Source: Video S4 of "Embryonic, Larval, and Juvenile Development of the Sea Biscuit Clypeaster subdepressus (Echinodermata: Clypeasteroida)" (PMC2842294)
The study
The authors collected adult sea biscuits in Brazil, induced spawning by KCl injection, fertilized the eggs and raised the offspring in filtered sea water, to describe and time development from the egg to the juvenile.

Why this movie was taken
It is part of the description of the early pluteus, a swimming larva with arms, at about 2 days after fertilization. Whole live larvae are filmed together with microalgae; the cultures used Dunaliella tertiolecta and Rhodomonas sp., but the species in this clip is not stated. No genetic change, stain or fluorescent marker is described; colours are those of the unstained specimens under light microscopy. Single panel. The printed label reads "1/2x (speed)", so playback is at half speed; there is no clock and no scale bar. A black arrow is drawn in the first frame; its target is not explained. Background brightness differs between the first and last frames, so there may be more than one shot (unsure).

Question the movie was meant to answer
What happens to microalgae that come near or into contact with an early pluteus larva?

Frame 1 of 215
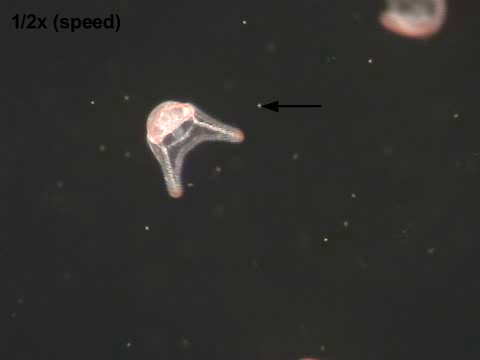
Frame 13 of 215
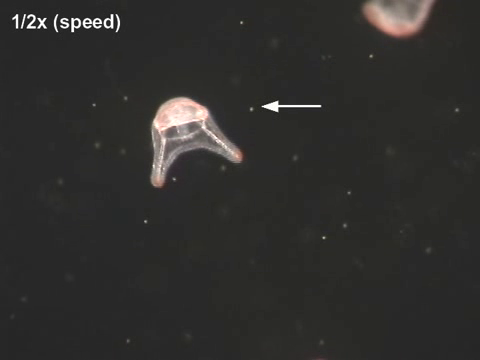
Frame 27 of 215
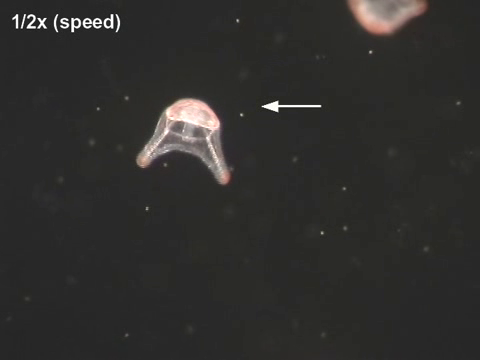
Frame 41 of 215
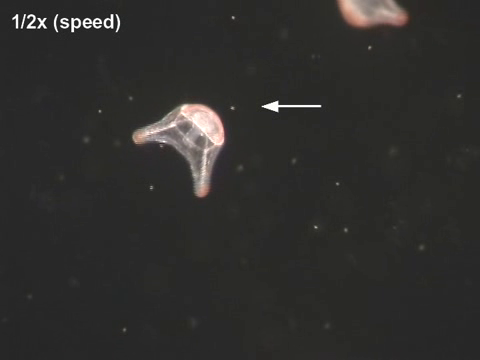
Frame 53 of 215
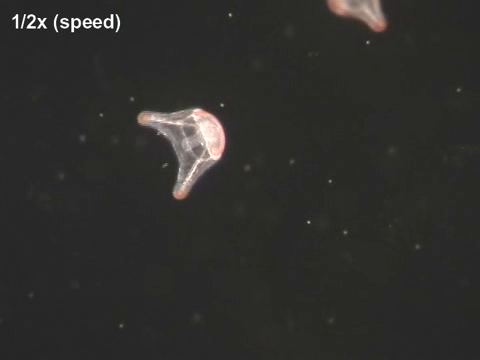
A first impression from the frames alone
One particle stays beside the same arm tip through more than a full turn without being eaten. Frames: one particle keeps nearly the same place off the inner margin, close to the tip, while the arm sweeps through more than a full circle. It lags around frames 91-93 and 133-135 and then regains its place, so it is not rigidly fixed. A small gap of water usually separates it from the arm. It never moves along the arm toward the mouth. Knowledge: water at some distance from a rotating body should slip behind, and a working feeding band should move a retained particle mouthward or reject it. Inference: something restores its position, such as a mucus thread, a small closed eddy at the tip set by ciliary flow, or cilia holding it without transport. Holding without transport would fit a band that is assembled before feeding begins, but feeding state is not shown. Coincidence or continuous swimming seems unlikely over a whole turn.

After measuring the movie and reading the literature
One particle stays beside a turning larva's arm
While one young sea biscuit larva turned more than a full circle, one small particle (probably an algal cell) stayed near the same arm tip and drifted in small loops, while the other particles tracked nearby moved past several times faster; what kept it there is not known.

At two days this sea biscuit larva has two arms and an open mouth but cannot yet feed. The first reader noticed a particle staying beside one arm tip while the larva turns. What is missing comes first: there is one particle in one larva, the other movies opened give no test, and the flow at the particle was never mapped. The fact of retention can be judged; its cause cannot.

I put every image into a frame fixed to the arm tips, whose separation is constant. Frames are stored in pairs, leaving about 103 independent images. The larva turns 403 degrees and the particle's angle about it advances 415. It stays 19-30 px from the same tip, on a larva 89 px across the tips. Eleven other track segments near this larva move at 3.4-5.4 px per image; the retained particle moves at 0.5-0.7. Four of those segments came to the space between the arms or the other arm, and none stayed. In frames 71-79 it is lost against the arm margin, so identity there is inferred.

Two details need correcting. The particle does move along the arm: it drifts inward, lies against or over the margin from about frame 45, and returns outward by 81. And the lags are parts of anticlockwise loops, about two and a half turns under heavy smoothing, of which about 1.9 come after the gap; the number depends on smoothing, the sense does not.

The loops do not come from simple tilting: a rigid part of the larva follows one cycle per turn almost perfectly, the particle hardly at all. My preferred reading is a local eddy in the lee of the leading arm, because water crosses the tips in the direction that would drive loops of this sense. Three results speak against it or weaken it. Another particle that entered between the arms did not circulate but turned toward the other arm. Two cycles per turn explain over half of the motion. And the particle overlaps the margin long enough to have stuck. A flexible thread too thin to see therefore remains a serious rival, and holding by cilia a weaker one. Nothing here shows how mature the ciliary band is.

The paper cites this movie for algae being captured, carried mouthward and deflected, perhaps by an opposing current; its Fig. 8 shows only anatomy. I did not find a retained particle mentioned. Vortices around starfish larvae are already described, so this is at most a new case of a known kind. Beads around rotating and held larvae would decide.

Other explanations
1. Flexible tether (mucus strand, ejected filament, long cilium), about 30%. For: bounded distance (19-30 px), margin overlap, motion partly tied to rotation. Against: no thread seen, but none could be resolved; it slides along the arm.
2. Held or handled by cilia, or a band not yet transporting, about 12%. For: larvae of this stage cannot feed, contact is possible. Against: it is 2-11 px off the margin for most images; cilia not resolved.
3. Different particles in succession, about 5%: only the gap 71-79 allows it, no newcomer is seen.
4. Active swimming, about 3%: outer particles drift at about 0.3-1.4 px per image on mostly smooth paths (one segment at 1.9); the retained one covers about 2 px per image in the laboratory frame (219 px path), so it would have to follow the arm by chance.
5. Rigid part of the larva, or another depth with no interaction, about 5%: checks.

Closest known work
Nearest opened: PMC2842294 (same movie): capture by arms, deflection, a possible opposing current; left as new is one particle retained beside an arm for over a turn. PMC8578555 (opened by keyword): describes starfish larvae as making counter-rotating vortices with ciliary bands, citing Gilpin et al. 2017 (not found by search, not opened), and builds an artificial particle trap; differs in organism and driver. PMC6417731 (opened by keyword): seastar brachiolaria, particle paths show arm currents and nearby slide surfaces affect particle paths; no retained particle found. PMC3751302 (opened by keyword): pilidium feeding; says echinoderm larvae use local ciliary reversals to move cells mouthward, and shows filaments ejected by Rhodomonas, a possible tether.

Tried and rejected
First automatic track jumped to bright spots on the arm margin after frame 41; replaced by a two-part track checked by eye. Rigid attachment plus tilt: rejected. One cycle per turn: rejected; two cycles per turn: not rejected, R2 0.53-0.58. Tip-registration error: residual sideways sd 0.55 px, correcting it leaves the loops unchanged. An eddy filling the whole space between the arms: not supported by the second particle. S5 and S6 give no test.

